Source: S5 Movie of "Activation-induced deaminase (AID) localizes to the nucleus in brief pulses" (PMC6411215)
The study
The authors use time-lapse imaging of single living human cells to follow where activation-induced deaminase (AID), a DNA-mutating enzyme, is located over time. AID acts on DNA in the nucleus, but earlier work on cell populations found it mainly in the cytoplasm. Fibroblast lines and a B cell line are filmed.

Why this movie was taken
It is one of two movies of Ramos, a human Burkitt lymphoma B cell line that also expresses its own untagged AID, filmed to compare B cells with fibroblasts. The cells were transduced with lentivirus to express AID tagged with mCherry; no drug treatment is mentioned. There is one greyscale panel, taken to be the mCherry signal; brighter means more tagged AID. No separate nuclear marker is described. Cells sit on LiveCell Array slides, which limit but do not prevent tumbling, and were imaged on a DeltaVision microscope at 37°C, 5% CO2. One image every 15 min for about 4 h; each image is held for many video frames. No scale bar or clock is visible.

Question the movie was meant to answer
How is AID-mCherry distributed within individual B cells, and does this distribution change over time?

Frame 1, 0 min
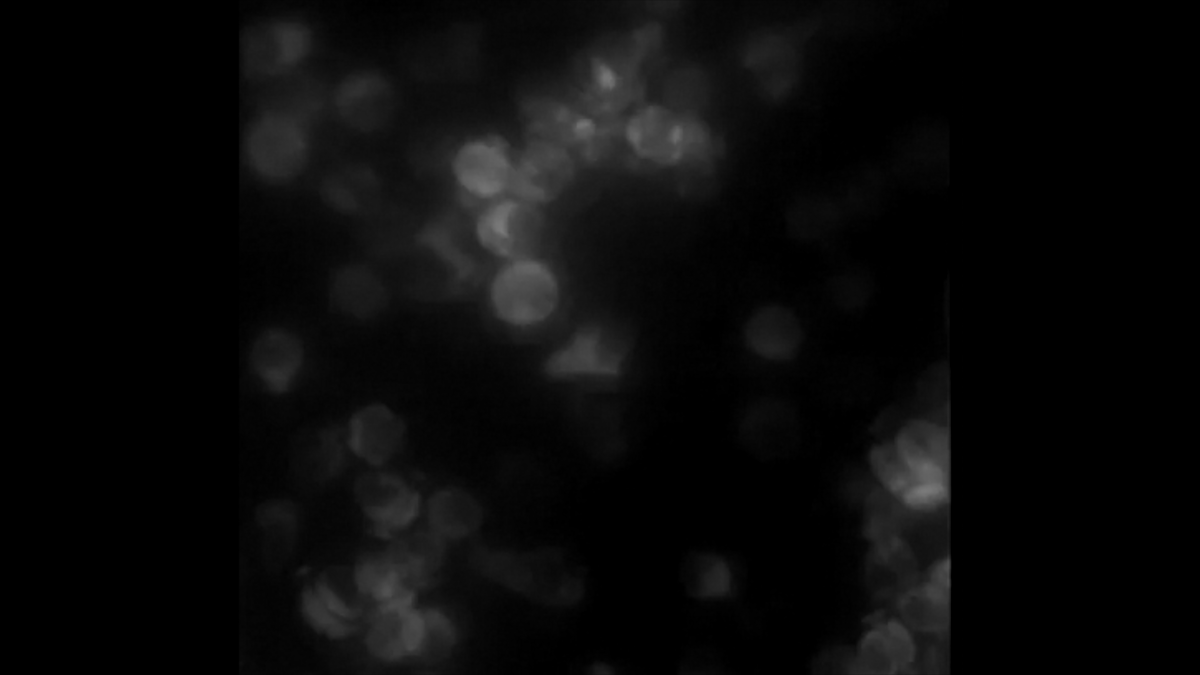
Ramos cells are germinal-centre-type B cells, the lineage in which AID deaminates cytosine in immunoglobulin genes to drive somatic hypermutation and class switching. The same activity threatens the rest of the genome, so access to DNA is restricted. Other work shows that AID enters the nucleus, is exported by CRM1 through a C-terminal signal, is held in the cytoplasm by retention factors, and is degraded faster in the nucleus. A mostly cytoplasmic population average could therefore hide brief nuclear visits by individual cells, which this movie can look for. It reports only the tagged AID, not the cells' own enzyme.

At the start, the cells express AID-mCherry at very different levels, as expected after lentiviral transduction, and they differ in its distribution. Several cells concentrate it in a crescent or rim beside a dimmer rounded region, probably the large nucleus that leaves a lymphocyte little cytoplasm; this fits cytoplasmic AID. In contrast, a large round cell at the lower end of the central chain carries signal almost evenly across its whole disc. AID may have entered its nucleus, but a mitotic cell without a nuclear envelope, or cytoplasm lying above and below the nucleus in this blurred widefield view, could look the same.

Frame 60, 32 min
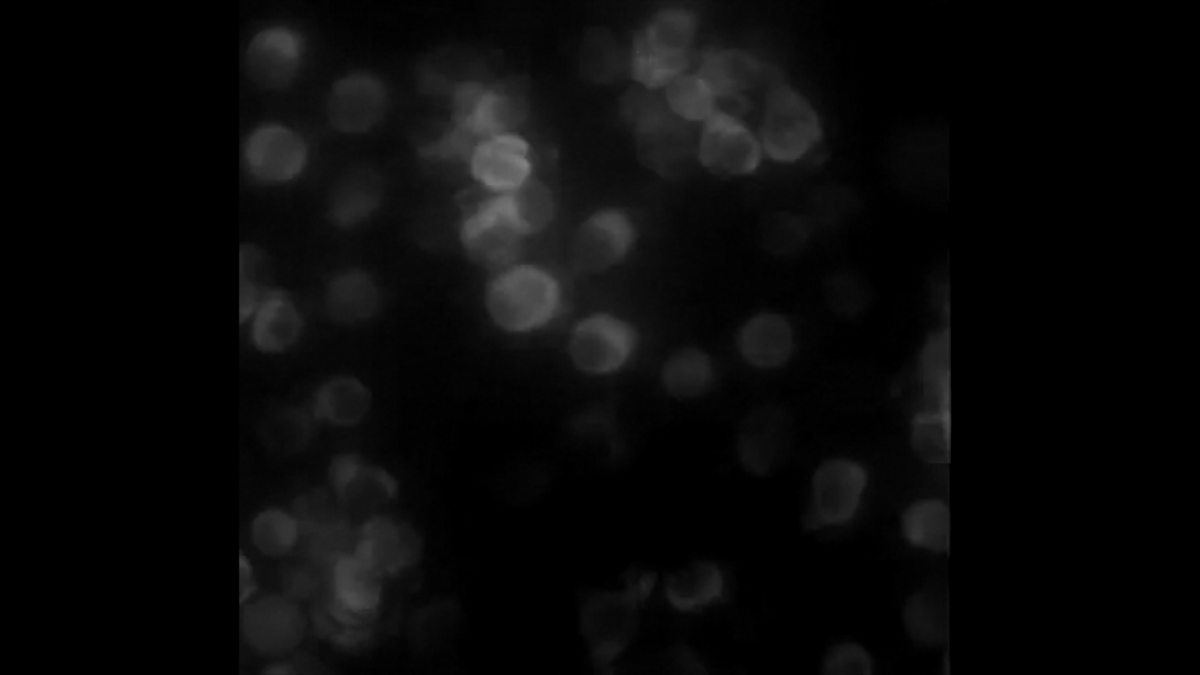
Most Ramos cells with a readable outline still hold AID-mCherry in the cytoplasm, as expected if export and retention outpace nuclear import. The cell just beyond the lower end of the central chain shows this best: its signal was a wedge at the start, then a wedge beside a dim round region, and is now a thick crescent around that region, probably cytoplasm beside the nucleus. The wedge-to-crescent change probably reflects the cell turning or changing shape more than AID moving.

The large round cell above it has gone from nearly even signal to a brighter rim around a slightly dimmer interior, without dividing. AID may be leaving its nucleus, but rotation or sharper focus could do the same. The dim, isolated cell the authors mark with an arrow stays almost even, with only a faint rim, so it remains a candidate for nuclear AID. Meanwhile the clusters rearrange: cells drift or crawl apart, making identities there unreliable.

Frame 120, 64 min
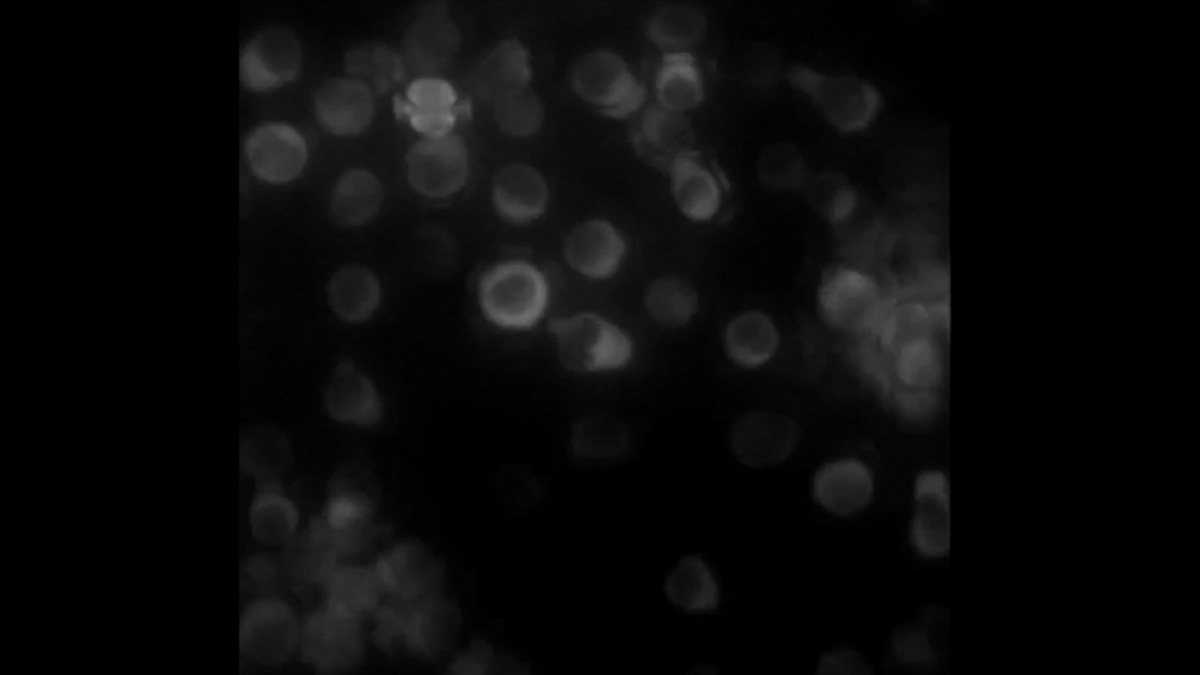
The dim cell the authors marked with an arrow has changed its AID-mCherry distribution. It was nearly even through 32 min; by 48 min AID forms a one-sided rim around a dimmer round region, probably the nucleus, and it still does at 64 min. AID may have been nuclear and then exported within about 15 min, or the cell may have turned, bringing cytoplasm that overlay the nucleus into side view. The nearer dim cell, between it and the wedge cell, stays even.

The large round cell follows one image later: patchy and fairly even at 48 min, then a thick bright ring around a dimmer interior at 64 min. The slight rim at 32 min was therefore not the start of a steady exit. Several neighbours also look sharper, so focus may contribute.

The wedge cell keeps AID on one side while extending a small process on the other, which supports reshaping. The central chain has dispersed into cells about 1.6 cell diameters apart in a regular pattern, probably settling into the slide's wells, which hold a cell but let it turn. A tailed cell at the upper right has a crawling lymphocyte's shape. A very bright two-lobed body near the top has mirrored side lobes, so one cell distorted at a well edge is likelier than a division.

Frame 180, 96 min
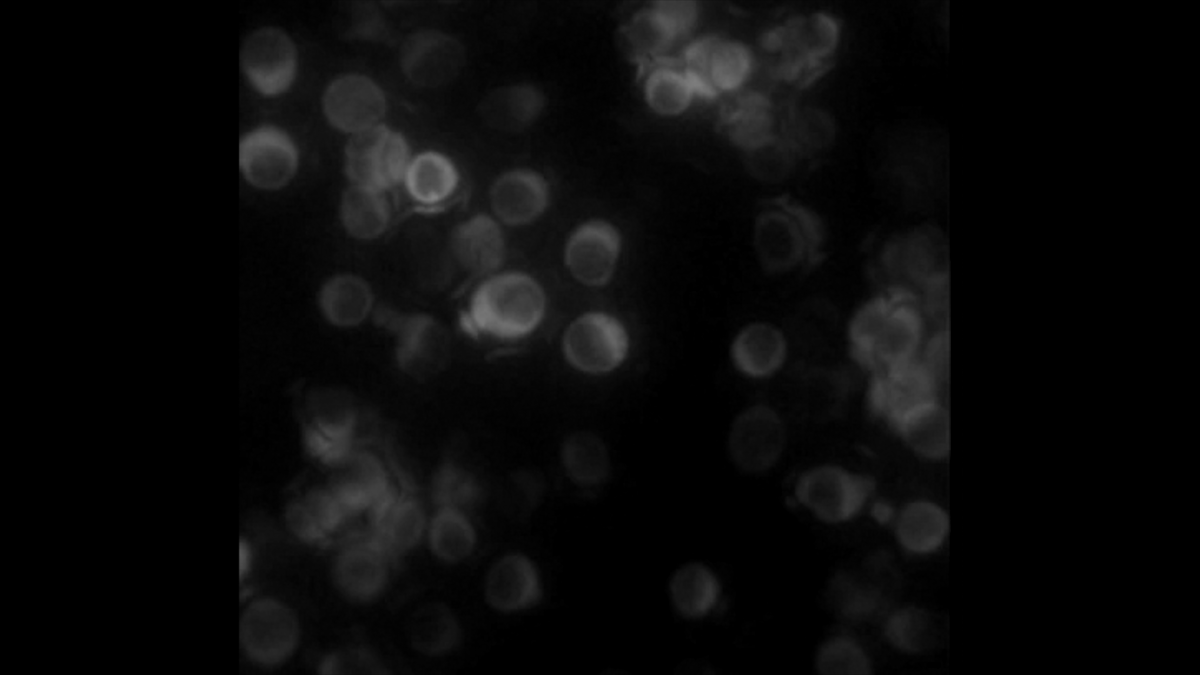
Ramos cells keep turning and reshaping while AID-mCherry stays mostly in the cytoplasm, as expected if export and retention still outpace import. In the cell just up and right of the large round one, the bright crescent swings from one side of the dim region to the opposite side by 80 min and remains a cap at 96 min. Its neighbour above does the same, and so does the arrowed cell, whose cap flips at 80 min and has swung back to the lower left by 96 min. Nucleus and cytoplasm therefore probably tumble together within the wells, which strengthens the rotation explanation for earlier changes.

The large cell's ring thickens on one side and becomes a broad cap beside an off-centre round nucleus, again without obvious nuclear filling. The wedge cell withdraws its process and rounds up, its AID still one-sided. Toward the right, a nearly even cell becomes irregular with a dim centre; AID exit or reshaping could explain that. The nearer dim, even cell is no longer in its place, so it cannot be followed.

The bright two-lobed body becomes one ring beside mirrored bars at 80 min and a single ringed cell at 96 min with similar total signal, so it was probably one cell distorted at a well edge, not a dividing or overlapping pair.

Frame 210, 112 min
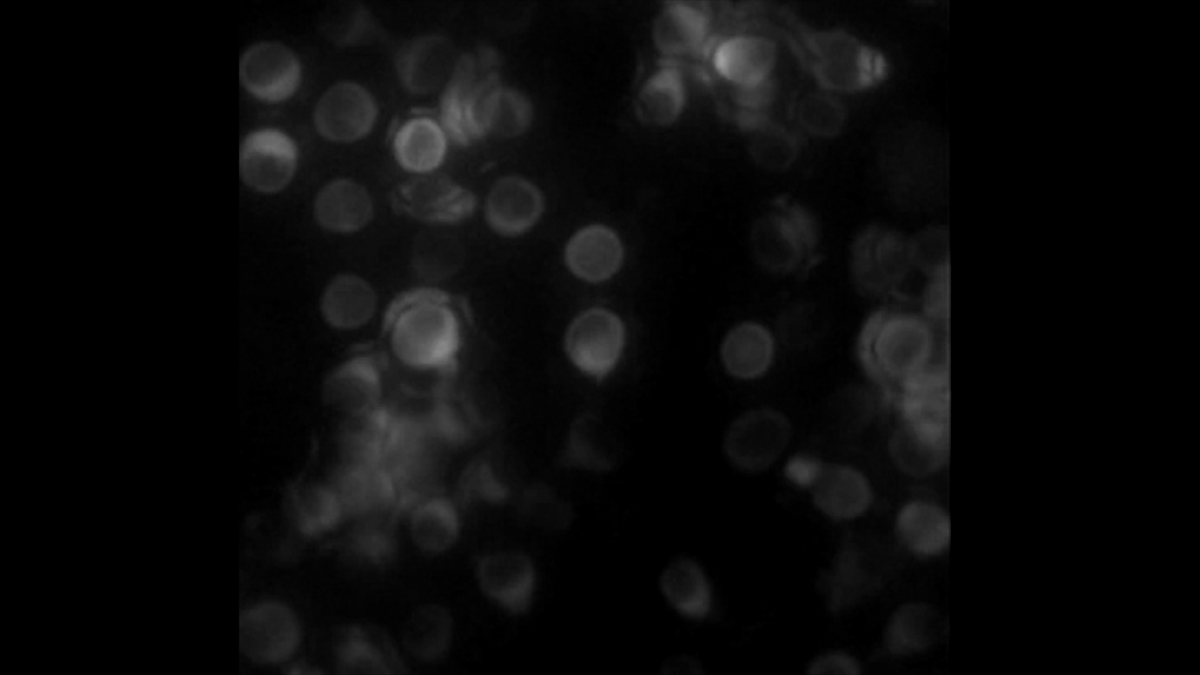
AID-mCherry may be entering the nuclei of two well-separated Ramos cells: the one up and right of where the large round cell sat, and the arrowed cell farther right. In both, a cap beside a dim nucleus at 96 min gives way to a nearly even disc with a thin rim. For the arrowed cell this is a return to its starting appearance, without division. Import outpacing export and retention for a short time could do this. So could the cell rolling until its cap lies above or below the nucleus, which widefield imaging would blend in.

Rolling is clearly happening nearby. The wedge cell's bright side swings from right to bottom, where a small point now protrudes, and the capped neighbour above shifts its crescent to the opposite side. The large cell, probably the one now about one well to the left, also moves its bright side while its nucleus becomes less distinct.

Toward the right, the irregular dim-centred cell becomes a more even oval beside a small bright body, so its earlier change was not lasting AID exit. Caps persist at the left edge, arguing against a culture-wide shift.

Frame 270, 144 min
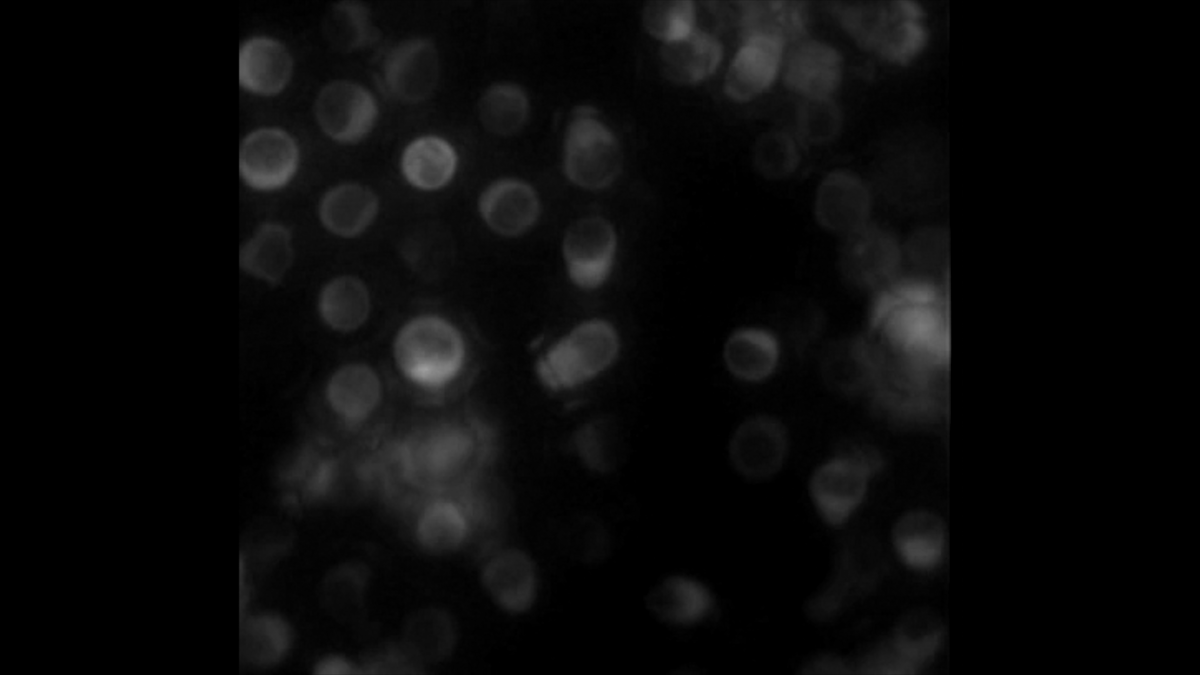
Both Ramos cells that had looked like candidates for AID-mCherry entering the nucleus now show clear exclusion. In the cell up and right of the large one, the nearly even disc gains a brighter lower rim by 128 min; by 144 min it is elongated, with AID packed at one pole beside a dim, round nucleus. The arrowed cell gains a weak rim at 128 min and a strong cap over a dim nucleus at 144 min. If AID did enter, it was cleared within about 30 min. CRM1 export could do that. In both cells, however, the bright side returns roughly opposite where it lay at 96 min, as expected if the cytoplasm rolled across the line of sight, so rolling gains support without excluding entry.

Rolling and reshaping remain visible. The wedge cell swings its bright crescent to the upper right, then looks stretched with AID at the opposite end. It may be polarising as a crawling lymphocyte does, but distortion at the well edge or an overlapping cell is possible. The large cell goes from a ring around a small, dim nucleus to a cap.

The dim cell below the arrowed one also regains a one-sided ring. A capped cell below and left of the large one becomes almost even, so the changes are not synchronised across the culture.

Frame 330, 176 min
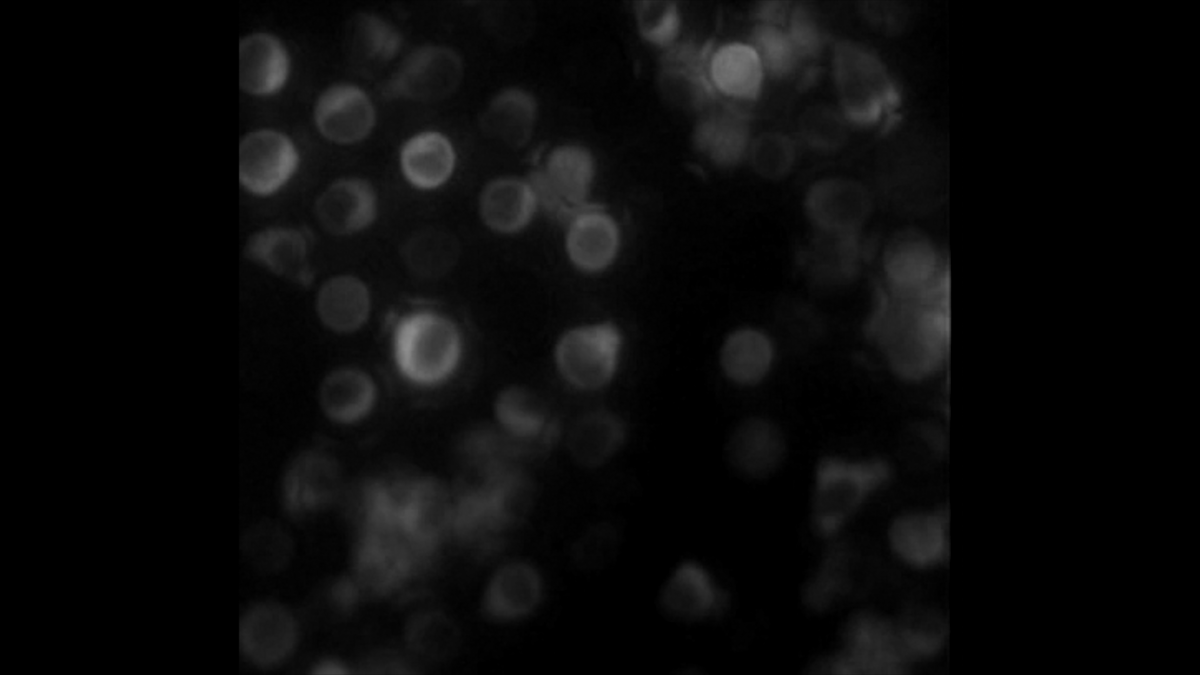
Ramos cells keep shifting AID-mCherry into and out of an even-looking distribution, each on its own schedule. The arrowed cell, right of the dark gap, becomes nearly even again: it keeps a cap through 160 min, but by 176 min has no distinct dim nucleus, as at the start and at 112 min. AID may have entered its nucleus within about 15 min, or its cap may have rolled over or under the nucleus. The dimmer cell below it also loses its ring, but its outline blurs, so losing focus could explain that.

The reverse happens below and left of the large cell, where the almost even cell regains a crescent around a dim nucleus. The cell cleared by 144 min still excludes AID at 160 min, its cap moving from the lower pole to the side; it then becomes a ring around a weaker dim centre, as expected if it tumbles. The large cell's cap also swings sideways.

The stretched wedge cell becomes compact, its AID moving to the opposite end, so its elongation was brief if it was one cell. Toward the lower right, a cell spreads into a triangle with AID in its corners, probably cytoplasm extending as it crawls or pushes against its surroundings.

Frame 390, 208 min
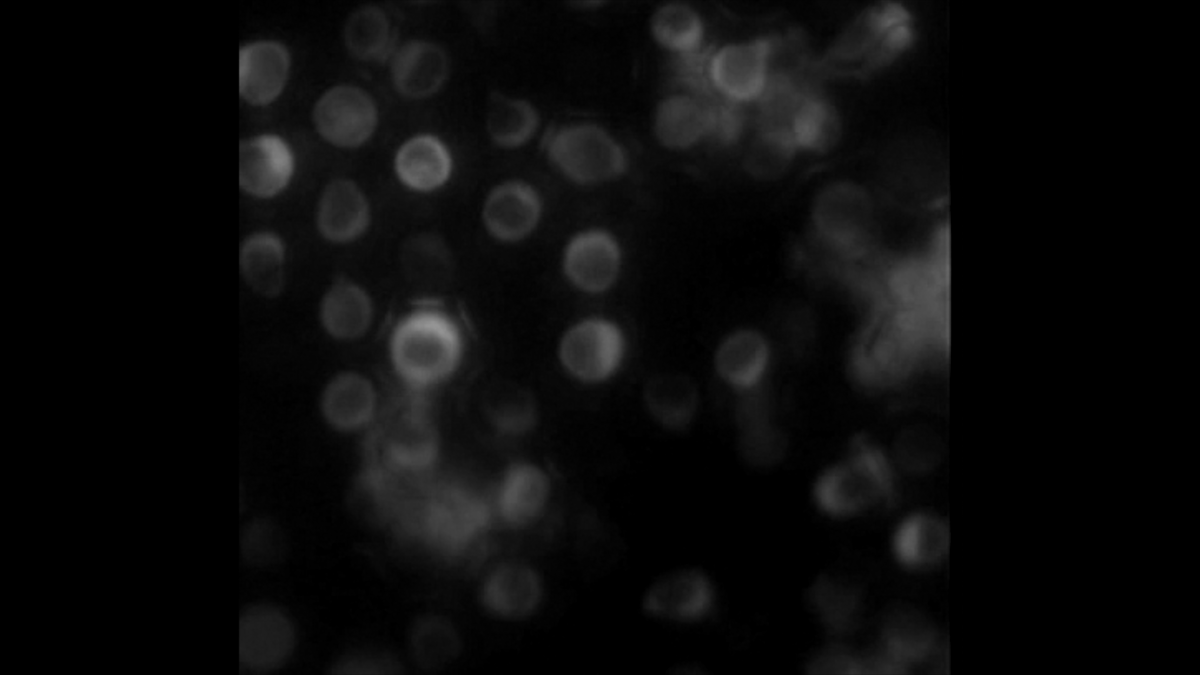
Two Ramos cells now complete a brief even phase of AID-mCherry that could be a pulse of nuclear AID. The arrowed cell, even at 176 min, shows a crescent beside a dim nucleus by 192 min and keeps one at 208 min, so any nuclear entry was short. The large cell goes from a one-sided cap to a bright, slightly patchy disc at 192 min, then to a thick ring around a sharply dim nucleus at 208 min, much as between 48 and 64 min. The pattern therefore recurs in both a dim and a bright cell.

Brief net import followed by CRM1 export could explain this. So could cytoplasm rolling over the nucleus and back: the arrowed cell's crescent returns nearly opposite its 160 min cap, and the large cell's ring is thickest on a different side.

The dimmer cell below the arrowed one is still blurred and even at 192 min, then cannot be followed. The cell below and left of the large one becomes nearly even again as the large one clears, so timing remains individual.

The wedge cell keeps AID one-sided throughout. The triangular cell probably rounded up around its nucleus, then became irregular again, fitting intermittent crawling.

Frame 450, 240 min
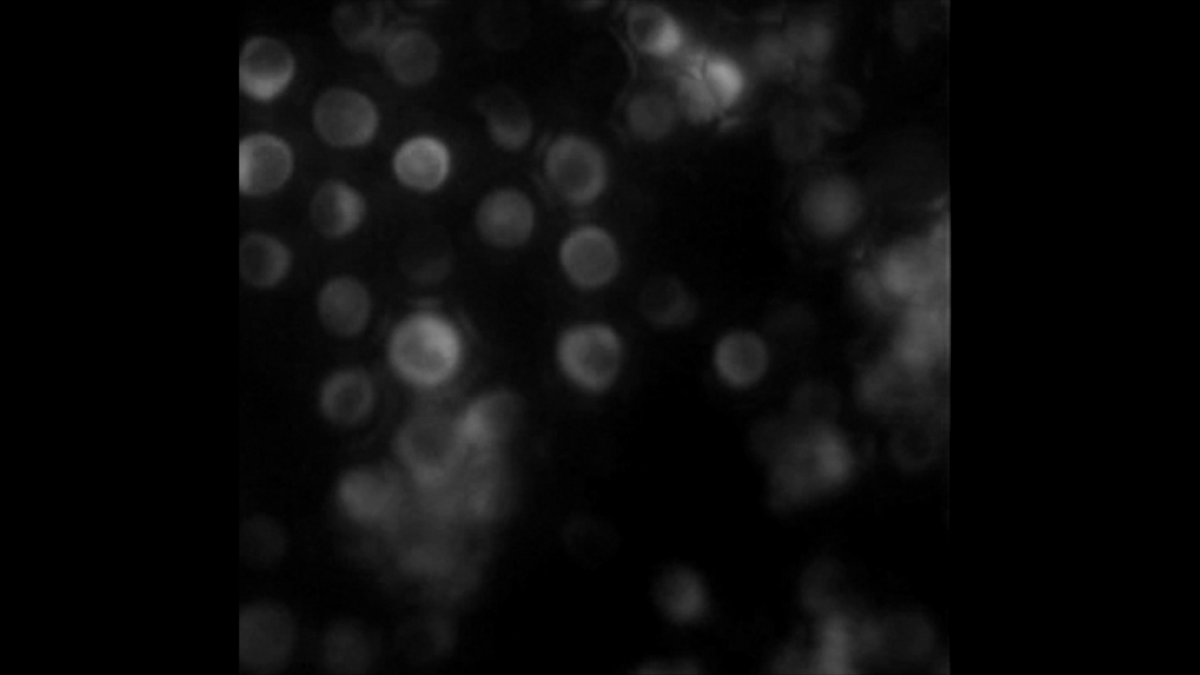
Ramos cells end the movie as they began, mostly with cytoplasmic AID-mCherry but with individual cells shifting out of step. The arrowed cell loses its clear dim nucleus again by 224 min and is still fairly even at 240 min, though one side stays brighter. This is a weaker approach to filling than at 112 and 176 min. Its neighbour to the left, up and right of the large cell, looks similar at both times. Both are partial candidates for nuclear AID, but the lingering bright side is also what an incompletely rolled cap would give.

The large cell's ring is thickest on top at 208 min and on one side at 224 min, with a clear nucleus. By 240 min its nucleus has become indistinct and the signal more even, though still brighter on one side. Renewed net import is possible, but the ring turned first, so cytoplasm rolling across the nucleus is at least as likely.

The cell below and left of it does the opposite, regaining a ring. Nearer the top left, a nearly even cell shows a strong cap at 224 min and has only a weak one-sided gradient by 240 min, so exclusion can also appear briefly. Without a nuclear marker, import and export remain inseparable from tumbling.

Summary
Other work shows that AID shuttles: it enters the nucleus, CRM1 exports it, cytoplasmic factors retain it, and the proteasome degrades nuclear AID, faster in S and G2/M than in G1 [PMC4565580]. This limits a B cell's exposure to a DNA mutator. Over about 4 h, most readable Ramos cells kept AID-mCherry in a rim, crescent or cap beside a dimmer region, probably the nucleus, as expected if export and retention outpace import. Individual cells departed from this out of step. The arrowed cell shows it best: nearly even to 32 min, excluded at 48–96, even at 112, excluded at 128–160, even at 176, excluded at 192–208, and partly even at 224–240. Its neighbour was even at 112 and excluded by 144; the large cell was patchy at 48, ringed at 64, filled at 192 and ringed again at 208. Cells settled into a regular array by 64 min, probably the slide's wells, where they tumbled and changed shape. Brief nuclear pulses are plausible, but cytoplasm rolling over the nucleus could produce the same sequence. I saw no unambiguous division.

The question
Partly answered. AID-mCherry is mainly cytoplasmic in most readable cells, and its apparent distribution changes within 15–30 min, individually rather than across the culture. These changes fit asynchronous pulses of nuclear AID. The speed is plausible: blocking CRM1 in Ramos raised nuclear AID-mCherry within about 30 min [PMC4565580]. The movie does not prove pulses, because it has no nuclear marker, blurs depth and samples only every 15 min. In seven of nine even episodes with a cap before and after, the cap reappeared more than 90° away, against about 40% of other comparable images. That favours rolling in at least some cells, though the numbers are small. The same group found by confocal microscopy that Ramos nuclei mostly lacked AID-mCherry once out-of-focus signal was removed [PMC4565580]. The movie cannot give pulse frequency or duration, or show what the untagged AID does.

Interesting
1. Even episodes recurred both in the large, bright cell and in the arrowed cell, which has roughly 2.5 times less signal. Saturation of retention or export by high AID expression is therefore not needed to explain them; intermittent import or repeated rolling would serve. Confidence is moderate, from two cells. Confocal stacks with a nuclear marker, across cells sorted by expression and with or without a CRM1 inhibitor, would test this.

2. Total signal in the large cell around 192 min, and in the arrowed cell around 112 and 176 min, changed by only about 10% across the even phases. If AID was nuclear then, little was degraded each time or synthesis replaced it; rolling would also leave the total unchanged. Confidence is low, because focus and display scaling affect brightness. Whole-cell fluorescence measured in three dimensions, with translation or the proteasome blocked, would test this.

3. Caps persisted on one side of the nucleus while cells turned, and some cells briefly took on crawling shapes, such as the tailed cell at 64 min and the triangular cell at 176 min. The off-centre nucleus may reflect B cell polarity, with the centrosome and most cytoplasm on one side. I am fairly sure of the asymmetry but not its cause. Labelling centrosome and nucleus while inhibiting actin or microtubules would test this.

